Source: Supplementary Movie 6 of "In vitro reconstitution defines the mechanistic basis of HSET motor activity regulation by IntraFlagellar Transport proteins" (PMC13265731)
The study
The authors mix purified proteins in flow chambers, without cells, to test whether and how IFT proteins affect HSET (KIFC1), a human kinesin-14 motor that moves towards microtubule minus ends and can crosslink microtubules.

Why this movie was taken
It is the motor-alone condition (GFP-HSET, no IFT protein) of a microtubule network assay; a companion movie has HSET with IFT52/70. Taxol-stabilised microtubules made from porcine brain tubulin (equivalent to 2.5 µM tubulin) were mixed with GFP-HSET (50 nM in the figure legend, 100 nM in the methods), sealed in a chamber and filmed at 32 °C. Wide-field epifluorescence, 10x objective, single panel. Only the fluorescent tubulin channel is shown, in grey; HSET itself is not visible. Imaging began about 1 min after mixing. The printed clock runs from 0 to 30 min, 1.5 min per frame (the methods say 1 min). Scale bar 200 µm.

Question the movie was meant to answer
Does the arrangement of the microtubules change over time with HSET alone, and if so, how and how fast?

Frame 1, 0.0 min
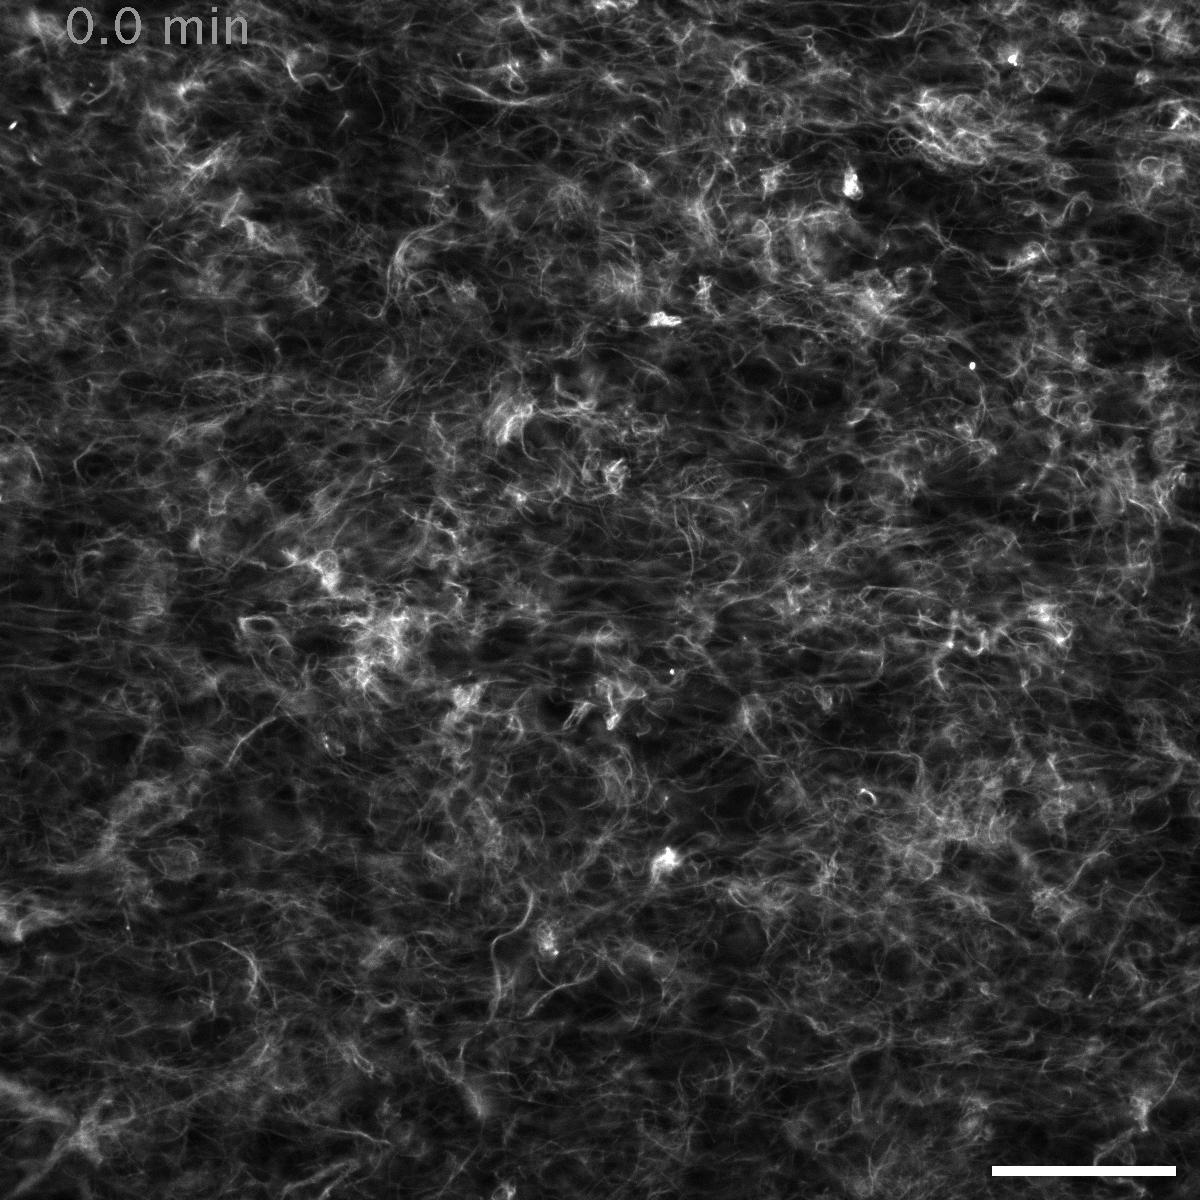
The system is a purified microtubule network with a single motor and no cell around it. HSET is a kinesin-14: in other work, its motor domains step toward microtubule minus ends while a second microtubule-binding site in its tail holds a neighbouring filament. It can therefore slide antiparallel microtubules apart, hold parallel ones together and gather minus ends into poles, as it helps do in spindles. Taxol suppresses microtubule growth and shrinkage, so large-scale rearrangement here should come mainly from crosslinking and motor force, presumably fuelled by ATP in the buffer. The experiment asks whether HSET alone can reorganise or contract this network, giving the baseline for adding IFT proteins.

About a minute after mixing, the microtubules form a disordered mesh that spans the whole field, with no regular asters and no large cleared areas. Many curved strands run for tens of micrometres, some near 100 µm, and are probably bundles rather than single microtubules, so crosslinking may already have begun. Tubulin is uneven, with denser tangles and a few compact clumps linked by sparser mesh; these could be early motor-driven gathering or aggregates formed during mixing. The sideways alignment of many strands probably reflects flow during chamber loading. One frame cannot show whether HSET is pulling.

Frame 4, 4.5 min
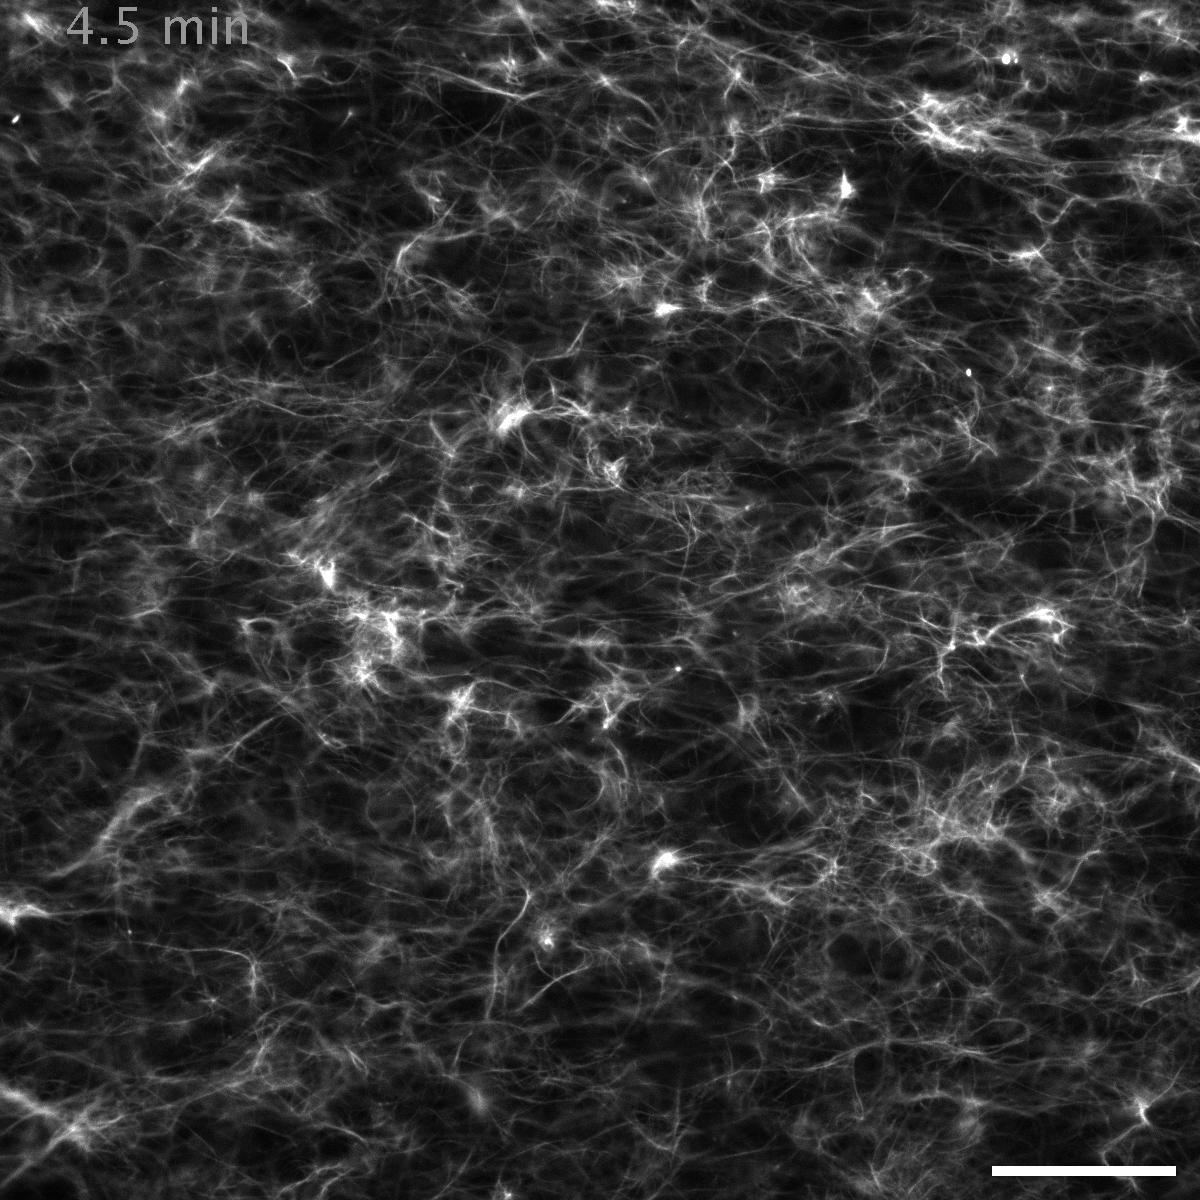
HSET is probably now crosslinking and pulling on the microtubules, tightening the network locally without yet contracting it as a whole. Over 4.5 min, curled and looped bundles become straighter: an S-shaped strand in the lower half extends, and hooked or wavy bundles on the right pull out into taut, branched lines. Slack filaments straighten like this when their ends are drawn toward separate anchor points, whereas pushing apart would tend to buckle them.

Neighbouring microtubules also seem to zip together, as hazy mesh resolves into brighter bundles with clearer gaps between them. Some dense clumps become tapered, with strands leading away, and so probably act as nodes that bear tension. The change builds gradually, and most nodes shift by only about 15 µm or less, with the mesh still connected across the field. Relaxation after loading flow, or passive bundling, could contribute; better focus could sharpen bundles but not straighten them.

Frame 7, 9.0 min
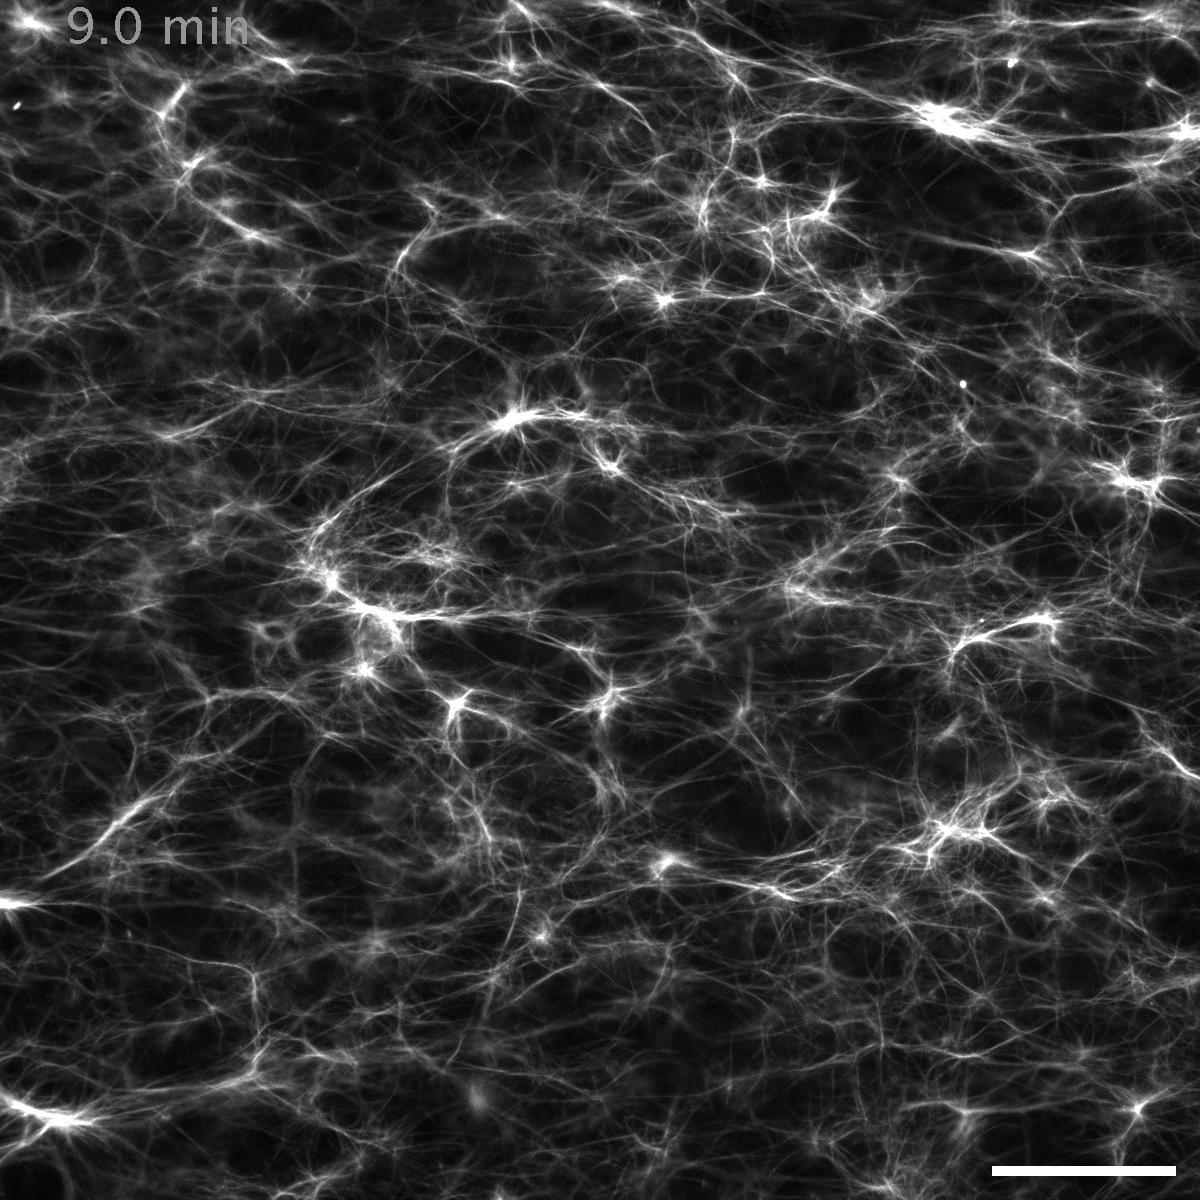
HSET is now probably gathering microtubules into local foci while pulling on the bundles between them, so the uneven mesh coarsens into a network of nodes and cables. Loose tangles condense: the one near the upper right becomes a dense, tapered node with bundles leading both ways, and several others gain straight filaments radiating from a compact centre. Left of centre, hazy mesh between two nodes draws together into a continuous curved bundle, while the spaces around it lose microtubules.

The radiating filaments make these nodes look like early asters, as expected if HSET carries crosslinked microtubules toward minus ends, though filament polarity is not visible. Motion has picked up since the start: the brighter filaments now shift at about 1.3 µm/min, against about 0.6 µm/min in the first step. Their sideways alignment also strengthens as cables straighten. Relaxation after loading flow should fade rather than speed up, so it becomes less likely as the main cause; passive bundling could still contribute. Most nodes move only about 5 µm and few more than 10 µm, and the network as a whole does not contract, suggesting that tension from several sides largely balances.

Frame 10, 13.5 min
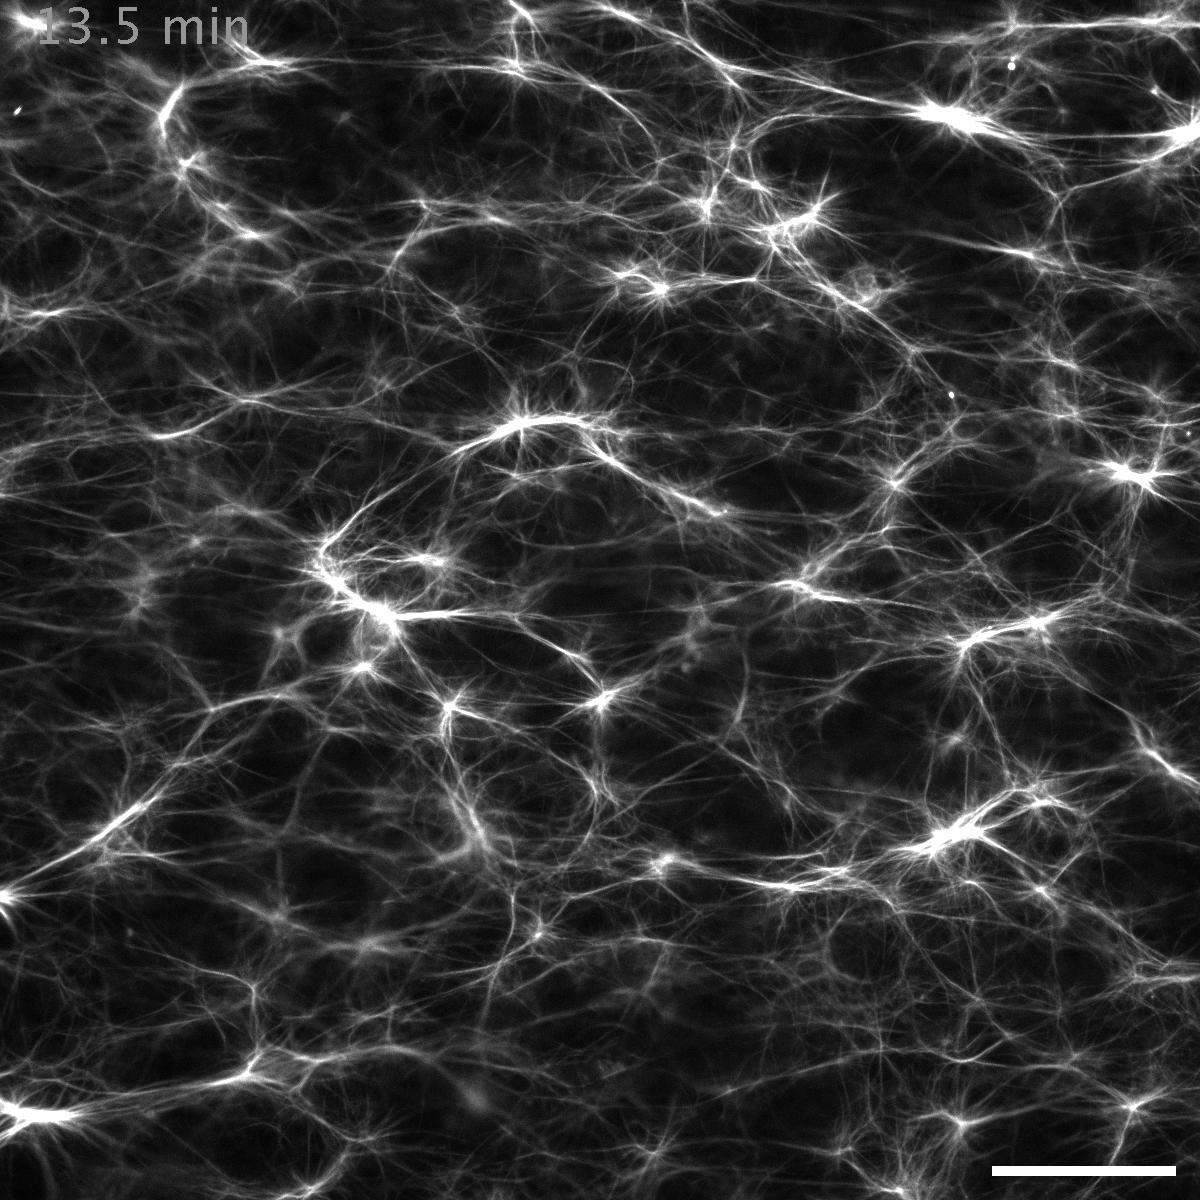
HSET is probably still drawing microtubules out of the loose mesh into existing foci, so the network coarsens in place. The two neighbouring foci left of centre join into one thick bundle, the fuzzy tangle beside them condenses to a compact spindle shape, and the lower-right tangle becomes a dense, tapered node. In the central arch, separate segments become an almost continuous cable while the mesh around it thins, which suggests that filaments are being recruited rather than only brought into focus. On the right, two foci also become linked by a continuous bar.

Short, straight microtubules or thin bundles now stand out like bristles from several nodes and along the arch. Side-by-side passive bundling would tend to lay them flat, so attachment near one end favours minus-end gathering by HSET, though polarity remains unseen. Motion no longer speeds up but holds at about 1.3 µm/min, without a sudden collapse. Most nodes move only about 3–9 µm, and their connecting cables persist, so contraction remains local, probably because opposing pulls nearly balance.

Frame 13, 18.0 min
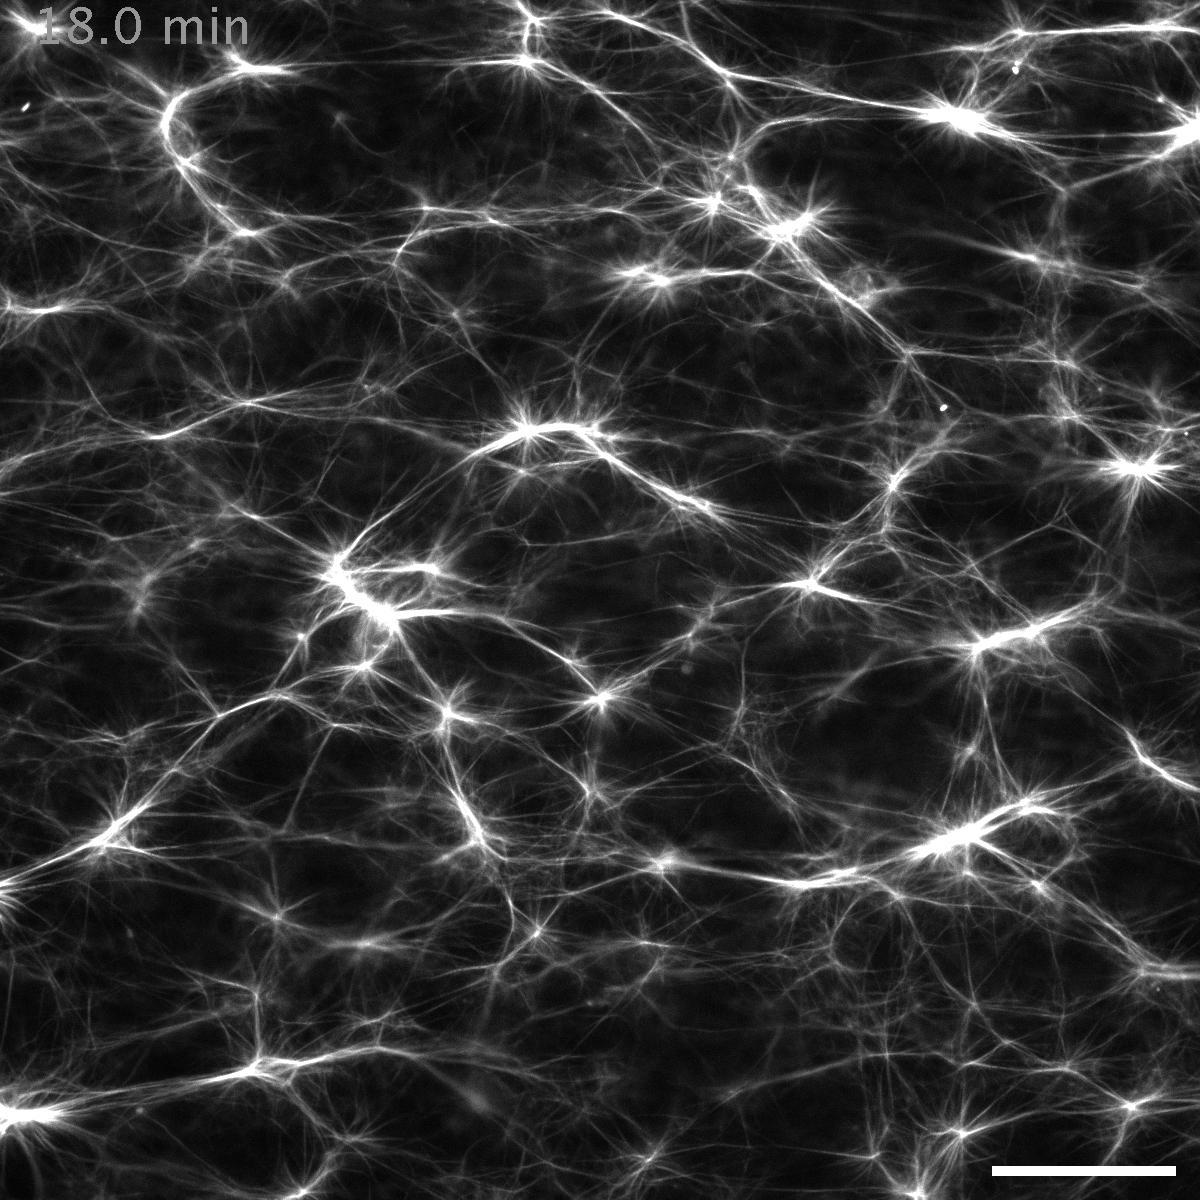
HSET is probably now shortening cables as well as thickening them, by sliding crosslinked microtubules past one another and gathering their ends. The central arch draws in from both sides, its bristled node and far tip approaching each other by roughly 23 µm (about 5 µm/min). Left of centre, the upper end of the thick bundle moves about 12–15 µm toward its lower end, and the bundle becomes stubbier and denser. Passive bundling would explain thickening, but this progressive shortening favours active force. A few micrometres per minute is a plausible pace for a slow kinesin-14.

Nearby foci also consolidate. In the branched cluster right of the upper centre, two dense parts close from about 40 to 30 µm, with a straighter cable leading away. The paired foci on the right, already joined by a bar, draw about 15 µm closer along it. Surrounding mesh keeps thinning, so microtubules are probably still being recruited. Long cables still link the nodes across the field, and the motion shows no acceleration, so contraction remains local.

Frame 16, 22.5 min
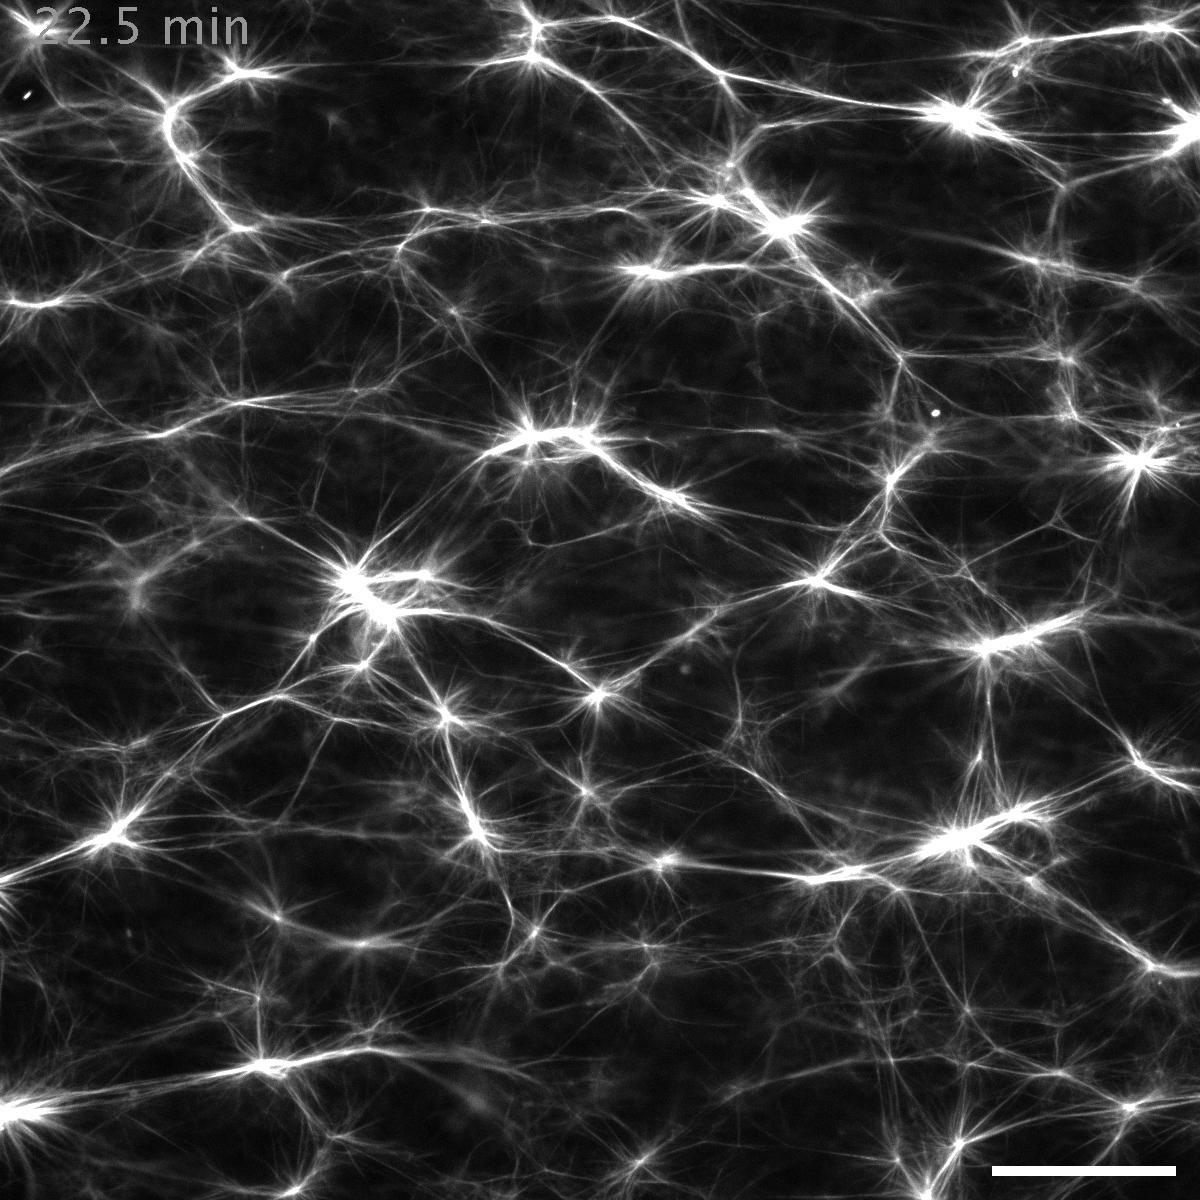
HSET is probably still shortening bundles into compact foci, and the network's nodes look increasingly like asters. The thick bundle left of centre keeps contracting from its upper end: its two dense ends draw about 12–15 µm closer, at roughly 3 µm/min, toward a single focus surrounded by bristles. The far tip of the central arch and the bristled part approach each other by a further 24 µm, or about 5 µm/min, while a short bar in the lower right is pulled about 15 µm toward the large neighbouring node. The paired foci on the right close by another 15 µm. Each keeps nearly the pace it had in the previous interval, which suggests steady sliding without a late collapse, although motion averaged over the whole field is now slightly slower.

Fine filaments now radiate more clearly from both shortening structures, consistent with end-gathering, although polarity remains unseen. Bent cables linking nodes on the right straighten and the mesh beside them thins, suggesting tension plus recruitment. Many nodes toward the edges of the field barely move, and the long links hold, so HSET continues to reorganise the network locally without contracting it as a whole.

